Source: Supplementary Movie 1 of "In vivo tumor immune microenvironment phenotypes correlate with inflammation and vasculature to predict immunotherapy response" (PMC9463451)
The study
The authors use reflectance confocal microscopy, a non-invasive method, on patients with suspected skin cancers or rashes. They score blood vessels, immune cells and inflammation in and around lesions, and compare these with tissue analyses and with response to a topical immune therapy.

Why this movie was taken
It illustrates what the method can record live in the dermis of a patient with a skin lesion (lesion type and any treatment not stated for this movie). No dye or label is used: grey level is light scattered back by the tissue, so brighter means more reflective. It is a single-panel, single-field view; imaging depth is limited to about 0.25 mm. The red outlines are annotations marking blood vessels; other structures are not identified. The printed clock runs from 0.00 to 12.00 s over 76 frames, about 0.16 s apart. Scale bar 100 µm. The study's videos can contain tissue motion, and some were stabilised by software; whether this one was is not stated.

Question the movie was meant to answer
What can be seen inside the outlined vessels in real time, and how does it behave, both in the middle of the vessels and along their edges?

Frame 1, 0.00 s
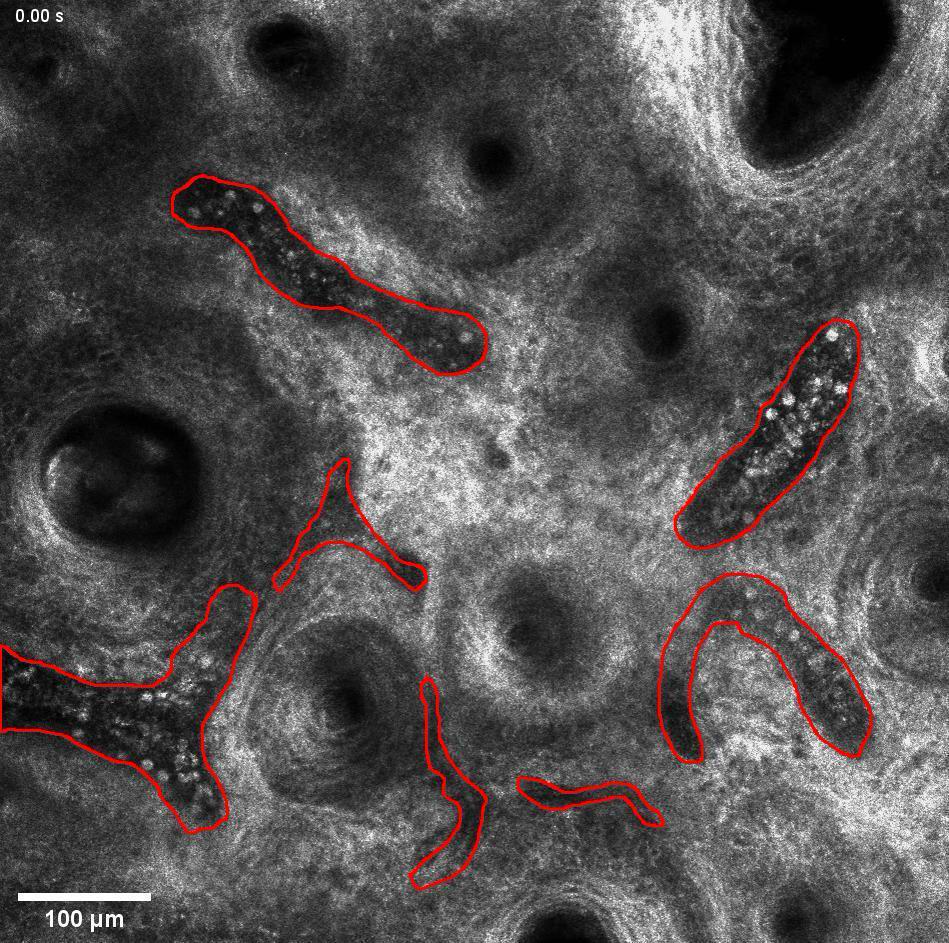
This is living human upper dermis, where small blood vessels run through a collagen-rich matrix that scatters light strongly. The dark-centred round structures with concentric walls are probably hair follicles and their openings. Vessel lumens look dark because plasma reflects little, so the blood cells supply the contrast.

The outlined segments range from narrow, capillary-like channels about 9 to 14 µm across to branched or curved vessels roughly 25 to 50 µm across. The wide ones are probably venules or dilated vessels, and their blunt ends likely mark where they leave the optical section. Red cells normally travel with the stream. In inflamed skin, as known from other work, endothelial selectins in venules catch passing leukocytes so that they roll along the wall, and integrins can then arrest them before they migrate into tissue.

At this instant, the wider vessels hold many discrete reflective bodies, the brightest about 6 to 10 µm across. That size and reflectivity suit leukocytes, although red cells or clumps could contribute without a label to tell them apart. They crowd the mid-lumen of the oblique vessel and some lie close to its edge, whereas the thin vessels show few. One frame cannot separate flowing from rolling or adherent cells; the following seconds test that.

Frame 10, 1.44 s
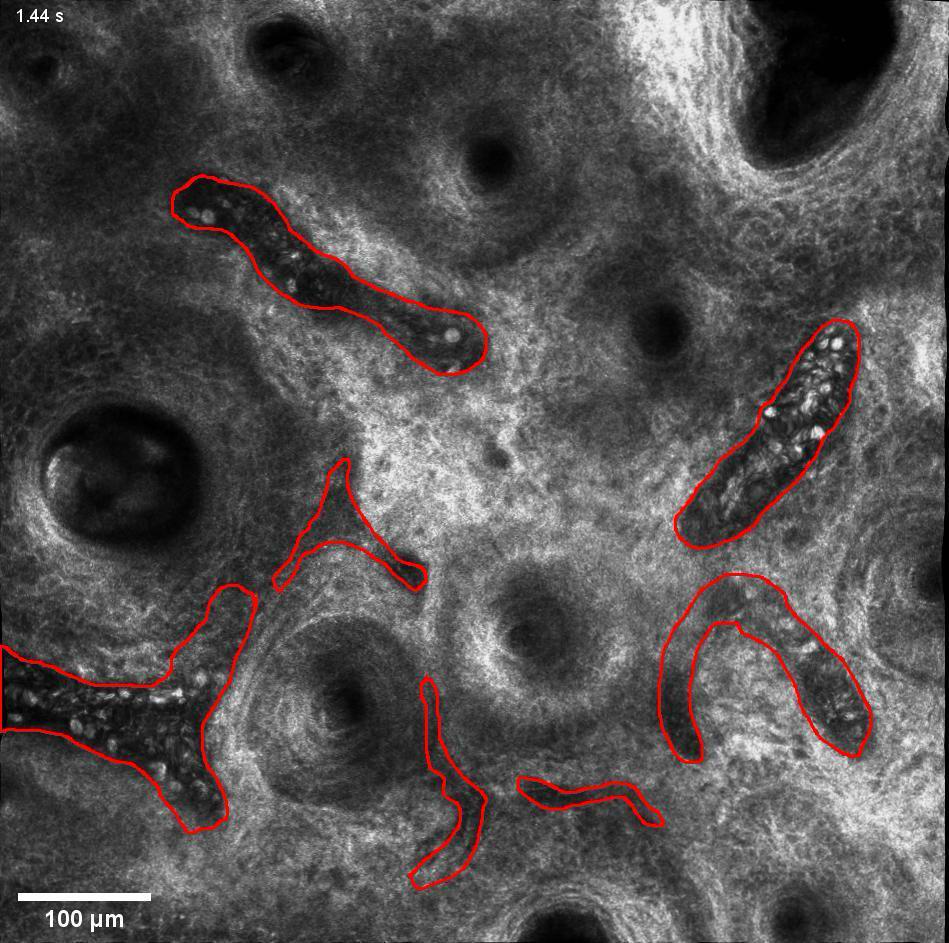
Blood is flowing through the wider vessels, and at least two kinds of cell movement now separate. In the oblique vessel's mid-lumen, the pattern of bodies is replaced from one image to the next, too fast to follow individual cells. Many look stretched, probably because they travel during the scan. Against this stream, one bright cell on the vessel's follicle-facing wall keeps its place throughout, as an adherent leukocyte would, and a fainter round body at the bend of the arched vessel does the same. On the oblique vessel's opposite wall, what is probably a single cell advances some 35 µm, then nearly stops.

In the upper-left vessel, a round body about 10 µm wide holds near the blunt end for about 1.1 s, then steps some 9 µm in a single interval and slows again. In the branched vessel, a large cell follows the lower wall in uneven steps at roughly 35 µm/s. Such stop-and-go travel suits selectin bonds that catch and fail, although locally sluggish flow could contribute. Because the surrounding matrix stays in register, tissue motion explains neither the turnover nor the steps. Slow wall contact favours activated venular endothelium, but 1.44 s shows no exit into tissue.

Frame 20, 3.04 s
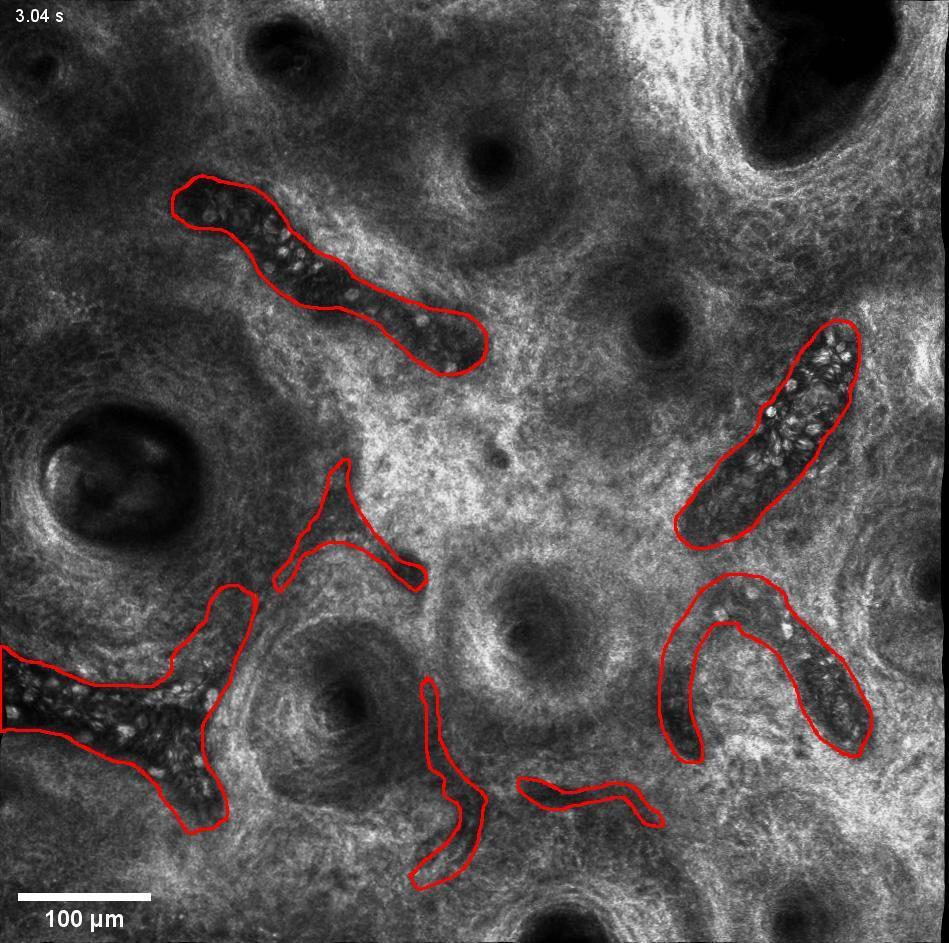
The leukocyte-like cells along the walls now show three grades of contact. In the oblique vessel, the bright cell on the follicle-facing wall still has not moved, so it has held for about 3 s while the mid-lumen pattern keeps changing beside it. That is longer than the pauses seen nearby and would fit early integrin bonding, but intravital work in human skin vessels counts a leukocyte as adherent only after 30 s (PMC3414823). A second cell has come into view on the same wall about 25 µm upstream and moves slowly toward it. The cell that had nearly stopped on the opposite wall can no longer be identified after about 1.6 s.

In the arched vessel, one bright cell creeps about 24 µm toward the bend, slowing from roughly 20 to 7 µm/s, while the round body at the bend itself stays put. Slow travel that loses speed suits rolling on selectins as bonds accumulate, though locally sluggish flow remains possible. The round body in the upper-left vessel continues the same way in uneven steps, averaging about 16 µm/s, so the cell that first held is now rolling. No cell visibly crosses a wall.

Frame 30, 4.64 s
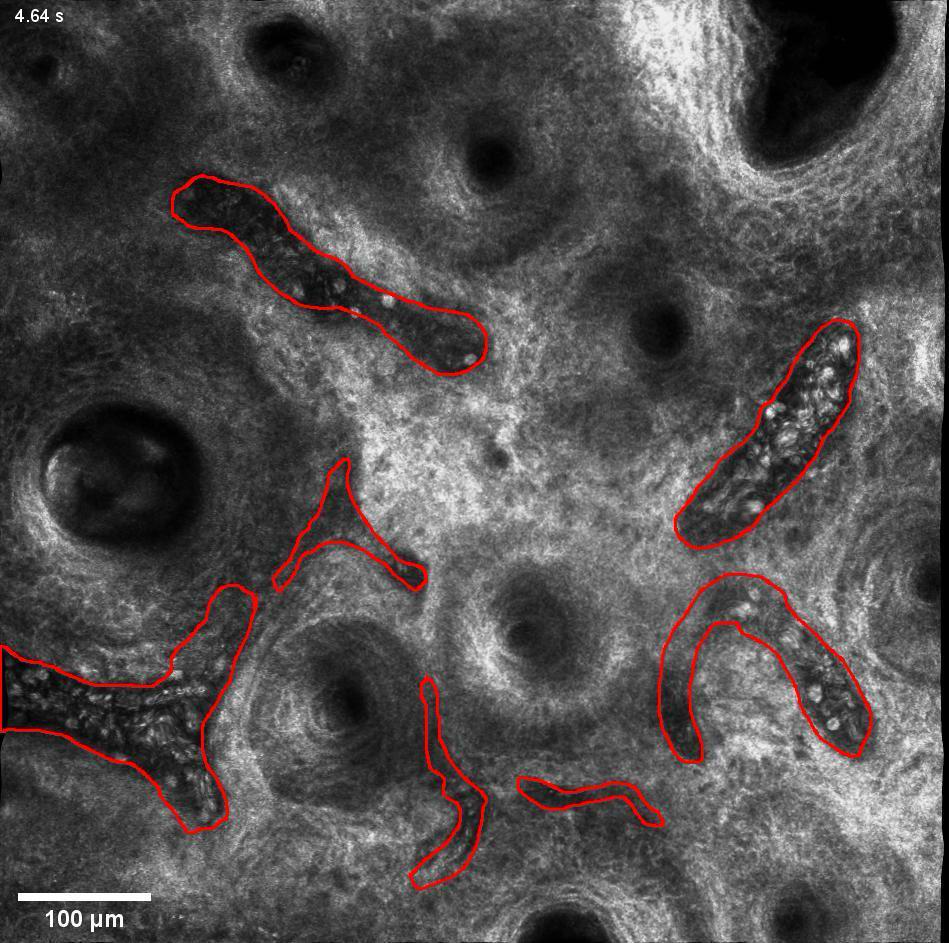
A leukocyte-like cell in the upper-left vessel is rolling from the blunt end toward the narrowing. It is the same round body seen near the blunt end at the start: between 3.04 and 4.64 s it moves another 30 µm or so and reaches the wall beside the narrowing, where it slows for the last interval. Its alternation of small and larger steps, averaging about 18 µm/s, fits selectin bonds forming ahead and failing behind. Another cell holds near the blunt end for about 0.6 s, a briefer contact.

In the oblique vessel, the cell on the follicle-facing wall has now kept its place for all 4.64 s. The second cell that approached it along this wall pauses upstream, passes it at about 3.4–3.5 s and is probably swept on, yet the first cell stays. At 4.64 s another body lies against it, which broadens its outline without showing spreading or exit.

In the arched vessel, the slow cell creeps a further 11 µm toward the bend by 4.00 s, then cannot be matched, so its slowing is not shown to end in arrest. Its wider limb now carries several larger, round cells, probably leukocytes arriving unevenly with the stream.

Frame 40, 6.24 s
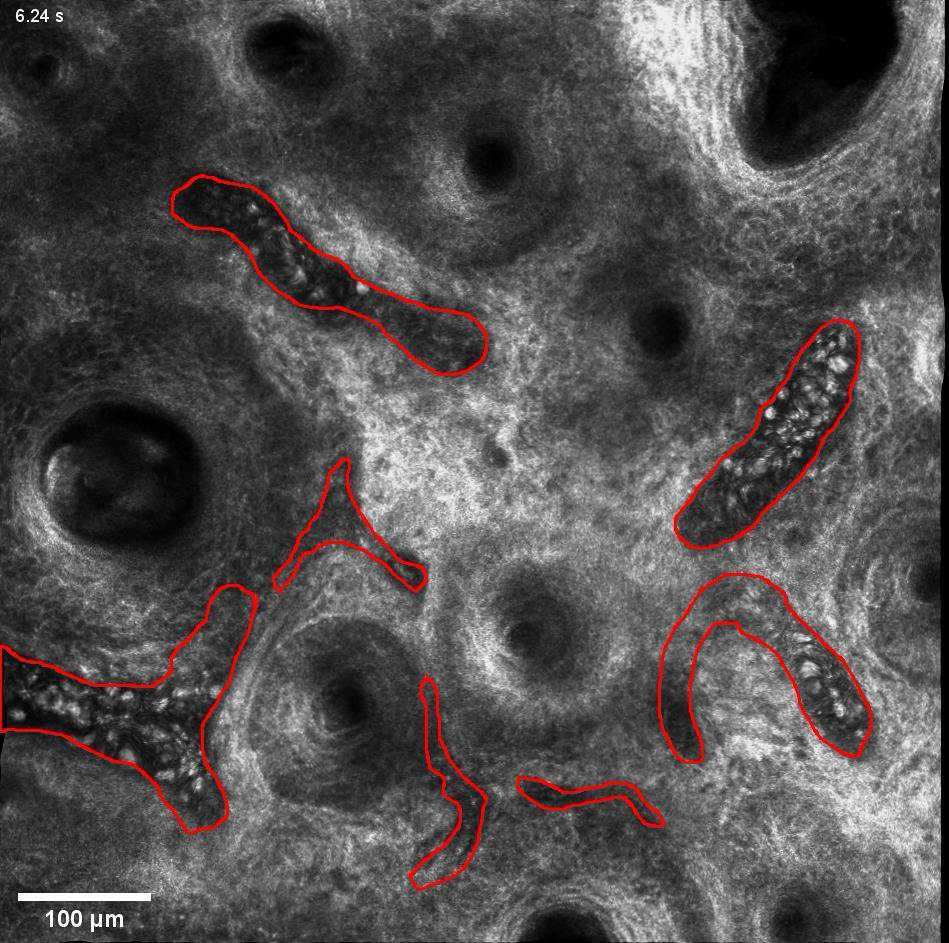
The leukocyte-like cell rolling in the upper-left vessel has now been followed for the whole recording so far. It travels another 22 µm along the wall past the narrowing, most of it in the first second (roughly 15–20 µm/s), then stalls from 5.76 to 6.24 s. In all it has covered about 79 µm in 6.24 s, near 13 µm/s on average, in the stepwise way expected of selectin bonds breaking behind and forming ahead. More bonds, or slower flow where the lumen widens, could explain the stall, which is too brief to call arrest. A second cell moves about 20 µm along the facing wall between 4.8 and 5.8 s, so both walls support this contact.

In the oblique vessel, the cell on the follicle-facing wall has now held for 6.24 s beside flowing cells. In the branched vessel, a cell settles on the wall below the upper branch at 5.60 s and keeps its place to the end of the interval. In the arched vessel's wider limb, one bright cell holds against the outer wall for about half a second, then moves on toward the bend, while other large cells are replaced. No cell visibly leaves a vessel.

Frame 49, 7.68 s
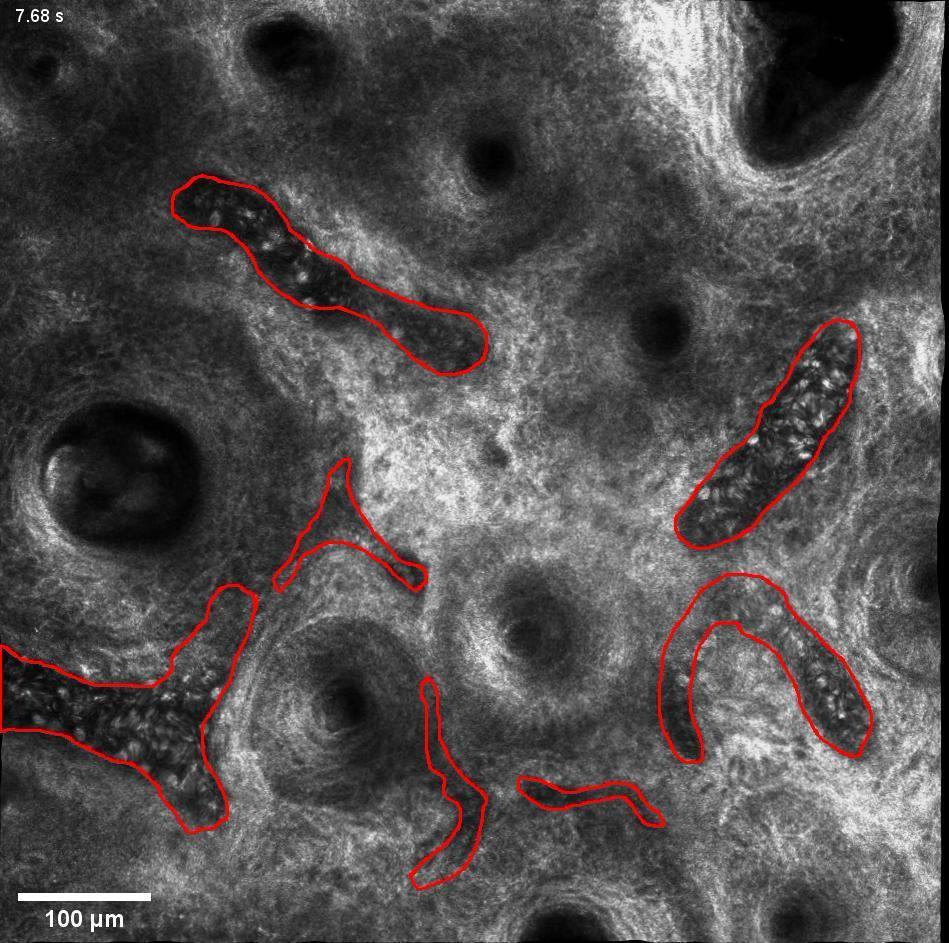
The leukocyte-like cell that had held in the oblique vessel lets go and travels along the wall, just after another cell passes it. From 6.40 to 6.72 s a second cell sits against it on its upstream side; by 6.88 s that cell is past it, and by 7.20 s it has probably run some 70 µm ahead and stopped on the same wall. The held cell keeps its place until about 7.0–7.2 s, then moves roughly 25 µm by 7.68 s in unequal steps, while the surrounding matrix stays in register. Seven seconds of holding was therefore reversible adhesion. Contact with the passing cell may have broken bonds, integrin or clustered selectin, but an earlier cell passed without dislodging it, so shear or spontaneous bond failure remain possible. On the opposite wall, another bright cell slows over the last half second.

In the arched vessel, the cell on the outer wall creeps about 30 µm toward the bend, near 20 µm/s, and the body at the bend, fixed until about 7.0 s, shifts about 6 µm toward the outer wall. In the upper-left vessel, the stalled cell releases at 6.4 s and is soon lost, while the branched vessel's wall cell holds. No cell visibly crosses a wall.

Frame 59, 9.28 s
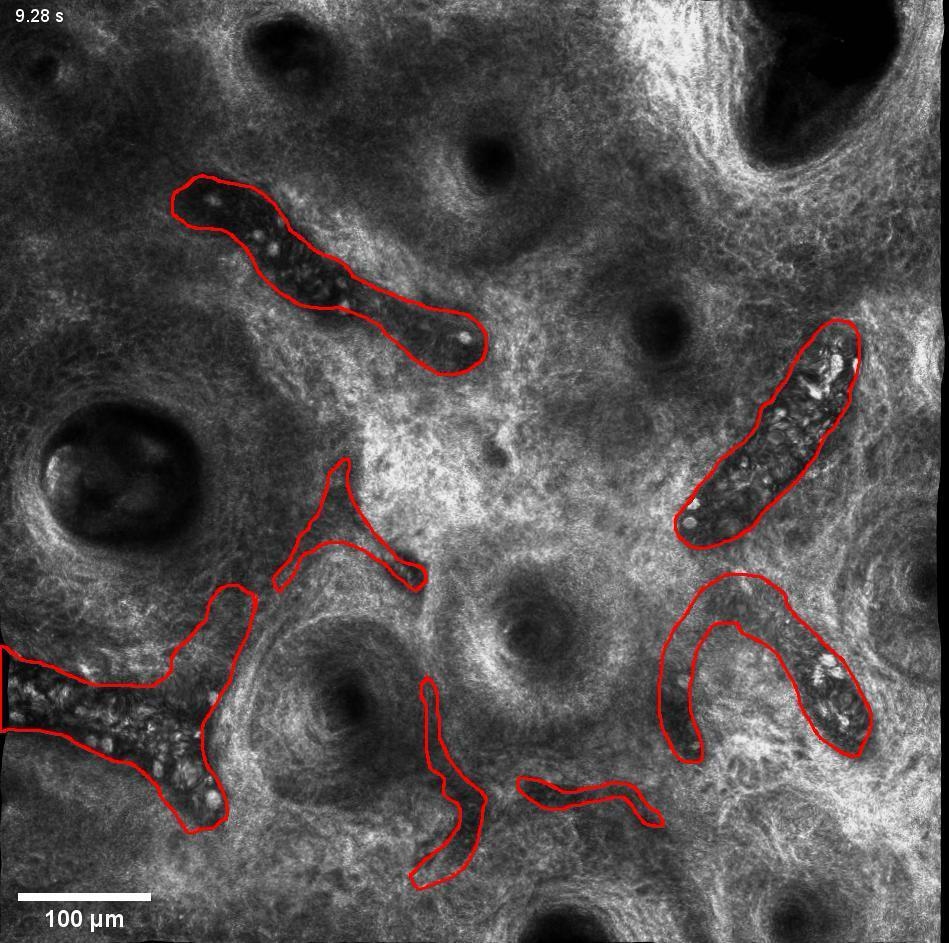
In the oblique vessel, several leukocyte-like cells now share the follicle-facing wall rather than one cell travelling alone. The cell that let go earlier lies about 20 µm further along at 8.0 s and stays within some 7 µm until 8.64 s. Ahead of it, the cell that had passed it creeps toward the vessel's end, and a third, larger cell holds between them from 8.48 to 8.96 s; by 9.12–9.28 s two cells sit together near the end, but which ones they are is uncertain. Bonds that catch and fail under shear would produce this queue of stop-and-go cells.

Mid-lumen cells turn over throughout; they look roundest around 8.5 s and most drawn out at 9.12 s, perhaps because flow fluctuates. In the arched vessel, two adjoining cells on the outer wall hold from 8.80 s and step about 9 µm together by 9.28 s, suggesting paired rolling. In the branched vessel, the wall cell keeps its place.

In the upper-left vessel, a bright cell appears near the blunt end at 8.80 s, at almost exactly the spot where the first rolling cell began, and stays within about 2 µm, suggesting wall contact or slow local flow there. No cell visibly crosses a wall.

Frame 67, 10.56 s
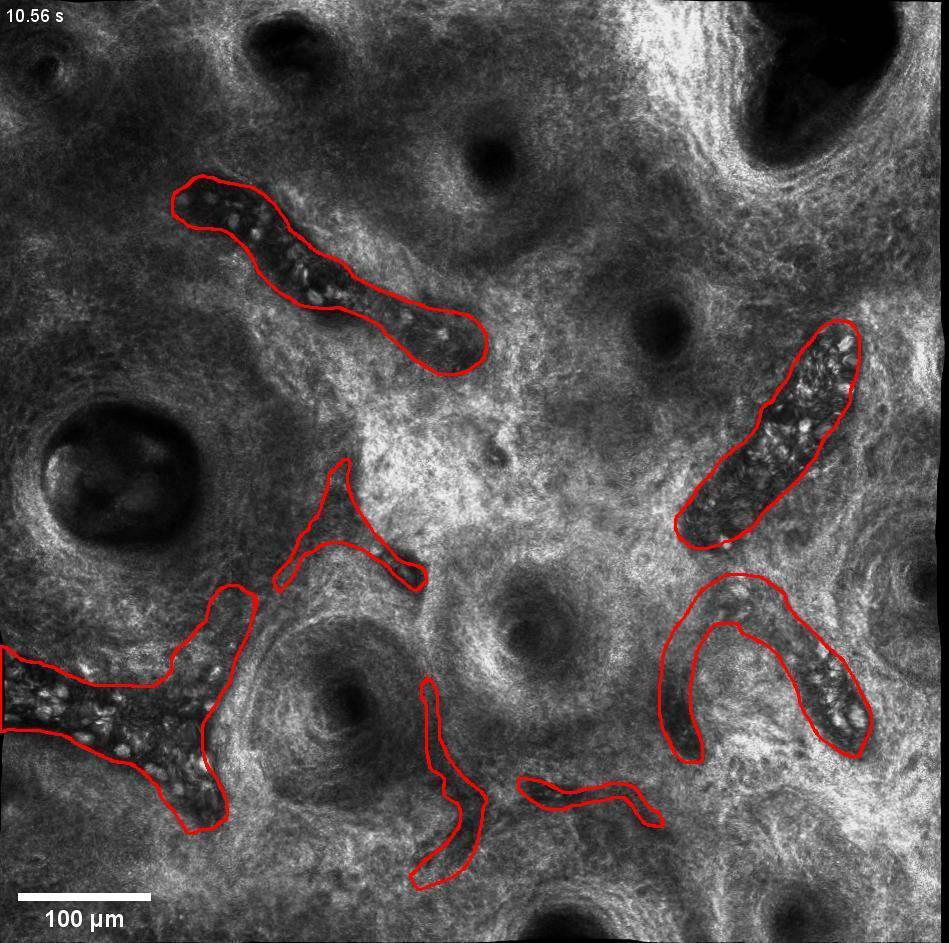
Cells keep catching on the vessel walls and letting go, while the stream beside them moves on. In the oblique vessel, two leukocyte-like cells sit side by side near the end of the follicle-facing wall until 9.60 s, but neither is securely identified there from 9.76 s; they probably rejoined the flow or left the section. On the opposite wall, a bright cell takes up a place at about 9.9 s and barely moves from it. In the branched vessel, the cell that settled on the wall at 5.6 s is lost after about 9.8 s, ending some 4 s of near-stationary contact.

In the arched vessel's wider limb, the two adjoining cells keep nearly the same place on the outer wall until about 10.2 s, then start moving and fade. Such persistence favours wall contact over chance overlap of passing cells. The bright cell near the upper-left vessel's blunt end holds until 9.92 s, making its pause about 1.1 s, and then steps away toward the narrowing.

Mid-lumen cells again vary between rounder, around 10.1 s, and more drawn out, at 10.24 s, without a regular rhythm. A small bright body at the oblique vessel's lower edge was not followed across the wall, so exit remains unshown.

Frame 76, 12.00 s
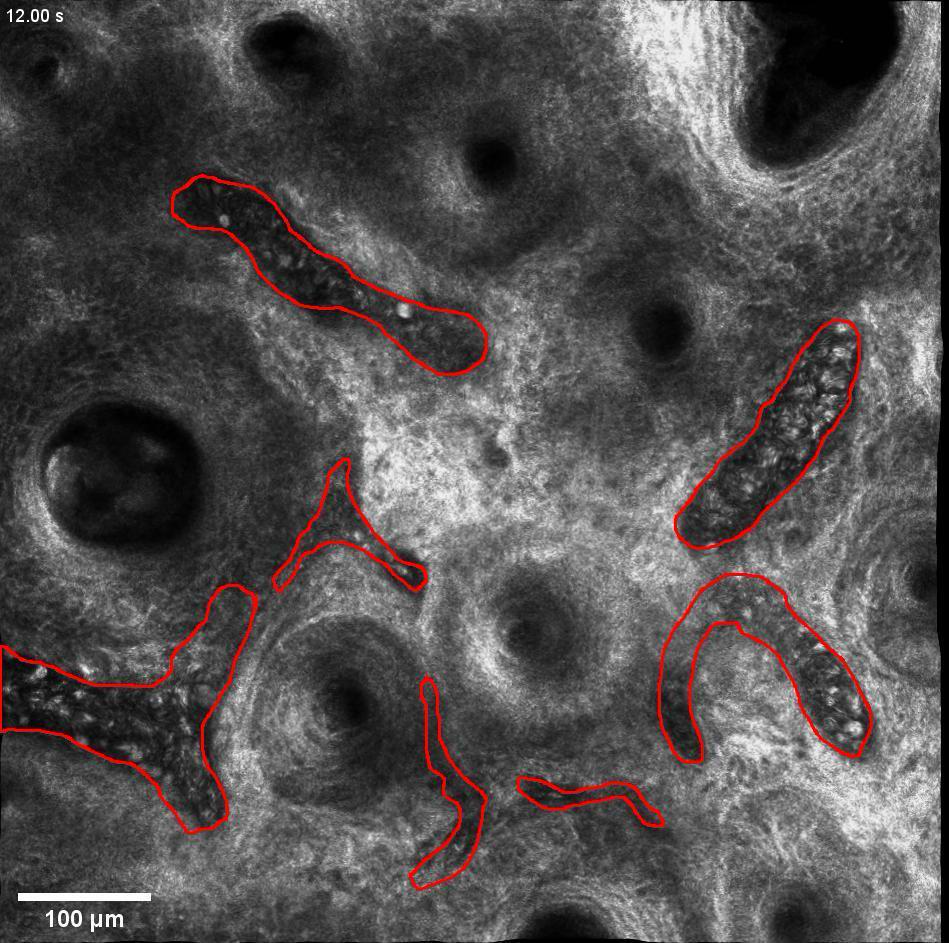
A second leukocyte-like cell now rolls the length of the upper-left vessel's narrower part, along nearly the same route as the first. It is the cell that paused near the blunt end: from 10.56 to 12.00 s it advances about 34 µm in uneven steps, near 23 µm/s, and ends against the wall beside the narrowing, moving only 2 µm in the last interval. Two cells pausing at one spot and then following one path suggest a favoured strip of sticky endothelium, or simply slow flow channelled there. Slowing along the wall suits selectin rolling with growing bond number, but this pause is too short to call arrest.

In the oblique vessel, mid-lumen cells are still replaced between images and look drawn out around 10.9 and 11.4 s. On its opposite wall, a bright cell creeps only about 6 µm until 11.5 s, then is no longer matched. Clustered cells at the end of the arched vessel's wider limb rearrange, so lasting adhesion there is not supported. The small body at the oblique vessel's lower edge hardly moves until about 11.0 s, then is lost, without a visible crossing.

Across 12 s, then, fast central flow coexists with slow, reversible wall contact, as activated venules would probably show; leukocyte exit is not shown.

